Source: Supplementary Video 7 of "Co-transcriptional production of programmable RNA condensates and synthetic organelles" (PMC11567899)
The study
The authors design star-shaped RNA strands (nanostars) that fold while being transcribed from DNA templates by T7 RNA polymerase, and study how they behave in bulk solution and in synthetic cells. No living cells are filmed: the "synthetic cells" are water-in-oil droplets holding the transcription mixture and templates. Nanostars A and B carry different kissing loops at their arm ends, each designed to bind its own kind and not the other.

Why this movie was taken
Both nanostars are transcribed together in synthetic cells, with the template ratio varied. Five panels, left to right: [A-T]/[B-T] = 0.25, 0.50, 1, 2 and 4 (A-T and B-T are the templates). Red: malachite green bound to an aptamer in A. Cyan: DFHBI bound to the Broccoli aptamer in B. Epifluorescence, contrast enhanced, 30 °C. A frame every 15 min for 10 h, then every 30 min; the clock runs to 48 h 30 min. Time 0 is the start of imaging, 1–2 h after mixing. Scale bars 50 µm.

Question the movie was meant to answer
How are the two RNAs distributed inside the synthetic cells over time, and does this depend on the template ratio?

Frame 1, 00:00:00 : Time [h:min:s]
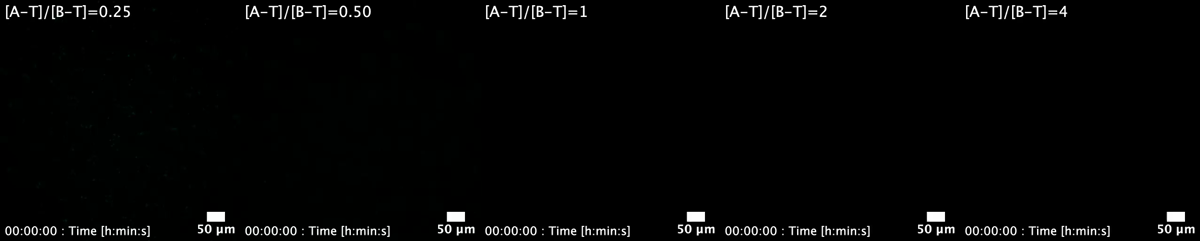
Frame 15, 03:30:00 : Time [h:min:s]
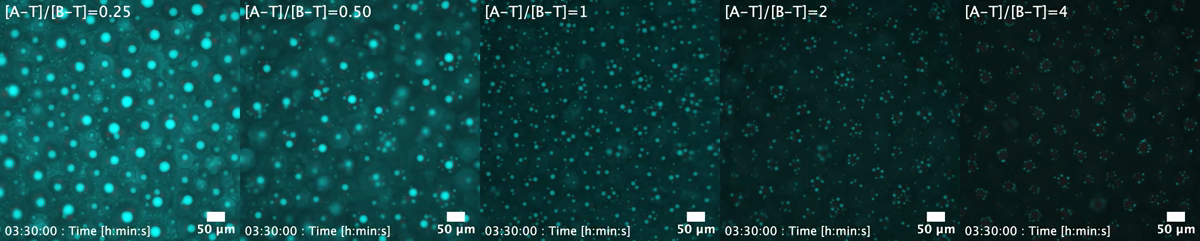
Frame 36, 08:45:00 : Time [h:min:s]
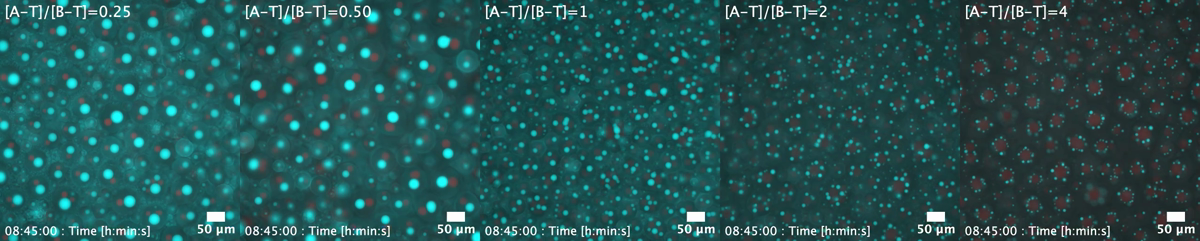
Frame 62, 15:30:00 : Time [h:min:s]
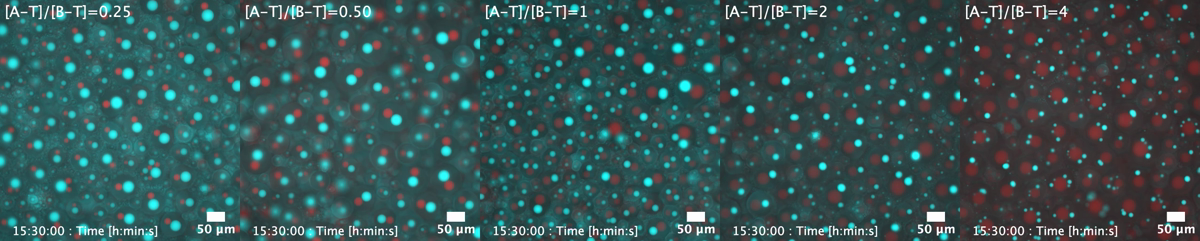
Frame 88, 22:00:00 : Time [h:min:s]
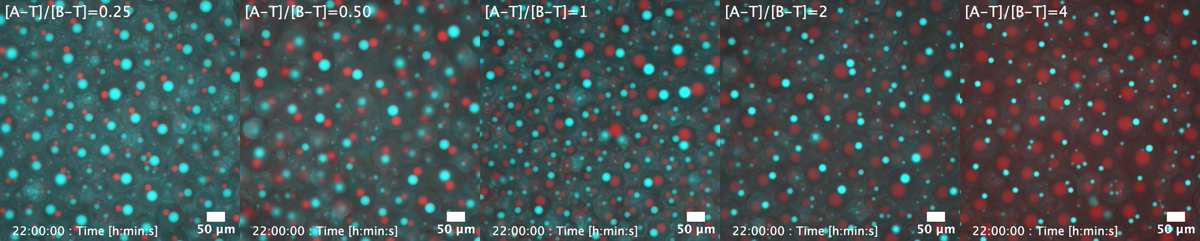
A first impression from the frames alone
A seems to approach its final size hours before its malachite green signal rises. Seen: B spots already outline a round territory around faint A at 2:45. By 6:45–8:45 this territory and the dim A disc inside it are close to the size of the later A sphere, yet A keeps brightening for 40 h. Using the B ring as a dye-independent outline of A suggests that much of A's volume is present while its reporter is still dim. Inference: this favours slow dye uptake or aptamer maturation over continued bulk A synthesis as the main source of late brightening, evidence separate from the late plateau in size used in the notes. It also warns that the apparent lag of A behind B may be largely a reporter lag. Caveat: early A is lobed and may be a loose, dilute mass that later densifies, and size is judged by eye.

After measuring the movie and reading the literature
RNA droplets reach full size before they brighten
The red-labelled RNA droplets in the synthetic cells are almost full-sized within about nine hours, yet their dye keeps brightening for two days, a delay the authors themselves report and put down to dye that was first lost into the surrounding oil.

Nanostar A is seen only through malachite green (MG), which glows when bound to an aptamer in A. The first reader saw small B spots circling a faint A mass of nearly final size, although A brightens for two days, and proposed that the dye, not A, is late.

No movie here labels RNA independently of the aptamer dyes or shows MG in the oil, so the cause is inferred. What is seen is clear. At ratio 4 and 8:45, 52 of 55 A discs had at least 90% of their final radius, all with under 60% of their 28.5 h MG signal. Over the next 30 h MG per volume rose more than 1.5-fold in 46 of 46. An unselected average of 54 cells agrees: half-max radius 12.6 µm at 8:45 and 12.9 at 28.5 h, while contrast rose from 34 to 72. The B ring, in the other channel, widened on the same schedule up to about 9 h.

Some results narrow the claim. At 4:45 only 8 of 32 discs had 90% of final radius, so early A is still growing. At ratios 1 and 2 the figures at 8:45 are 23 of 39 and 41 of 65, and a sizeable minority grow later. After about 11 h the ring widens while B spots merge and no longer outlines A.

Other movies exclude simple alternatives. In video 6, nanostar C carries both aptamers on one strand: its Broccoli signal was complete by about 6 h, with MG under a fifth of its final value. Non-sticky A-bar, which forms no condensate, brightened slowly too. All three panels of video 8 have early cyan and late red. Thus 5 of 6 MG-carrying panels show the delay. The exception is A alone in video 6, whose MG peaks near 17.5 h, dips and recovers. Disc size could not be measured reliably in those movies.

The paper already says this. Its text attributes the delay to dye partitioning into oil 'rather than to a slower growth of the condensates'. Figs. 3c and S29 show the early size plateau, Fig. S31 the delay and its explanation, Fig. S40 both dyes at these five ratios, and pristine Fig. S35 shows A dim at 12 h and bright at 48 h. In bulk most MG arrives within 10-12 h, favouring the oil account, though its slow creep to 48 h leaves room for binding or photophysics.

The observation holds with corrected timing and the interpretation is supported, but both are published. Only the per-cell counts and the B ring as a ruler are extra.

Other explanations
1. Continued A synthesis to 48 h. For: MG rises to the end; 7 of 46 (ratio 4), 26 of 63 (ratio 2) and 15 of 40 (ratio 1) discs still grow over 10% in radius after 8:45. Against: median radius x1.03-1.05 while MG rises 3.0- to 3.8-fold; C's Broccoli signal is flat from about 6 h while its MG rises. Main cause: about 4%; minor contributor before about 11 h: likely.
2. Densification at fixed volume. For: it would raise MG per volume, and RNA density was not measured. Against: A-bar rises without condensates. About 3%.
3. Slow MG-aptamer binding, folding or photophysics rather than oil exchange. For: bulk MG creeps to 48 h, and the authors invoke it there. Against: most bulk MG arrives early. Dominant source of the delay: about 20%.
4. Display artefact. For: contrast-enhanced, compressed video with poor early fits. Against: pristine micrographs in Fig. S35 also show A dim at 12 h and bright at 48 h; fluorimetry agrees (Fig. S40). About 2%.
5. B ring set by crowding of B spots, not by A's edge. True after about 11 h; before that the ring and the disc agree, but the ring also includes the B spot radius.

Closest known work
PMC11567899 (source paper; opened): same system, same delay, same conclusion. It differs only in using single-nanostar samples for the size curve (Fig. 3c). Left as extra here: per-cell counts of size against MG in the binary movie and the B ring as a second outline, both supporting the published claim.
PMC12865034 (opened, passages): transfer of small molecules between emulsion droplets, noting that hydrophobic fluorophores transfer in proportion to hydrophobicity; no MG or RNA condensates in the passages read; published later.
PMC11289419 (opened, keyword passages): orthogonal RNA nanostar condensates with fluorogenic aptamers; no dye lag in emulsion droplets in the passages read.

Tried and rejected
Disc radii in other movies failed. A-only discs in video 6 gave R/R22h up to 1.36, probably haze plus the dip in intensity. A and B-bar in video 8 gave only 1-2 of 39 discs before 12 h and radii up to 2.4 times the end value. Neither is used for or against. Ring radius after about 11 h rejected because B spots merge. Sphere fits at 2:45 pass in only 5 cells (ratio 4) or 1 (ratio 2), so the unselected stack average is used there; in ratio 2 that average is not monotonic (10.1 µm at 2:45, 9.1 at 5:45, 11.1 at 28.5 h). Ratios 0.25 and 0.50 not fitted (A small and blurred). Literature searches found no other paper on MG delay in droplet transcription.

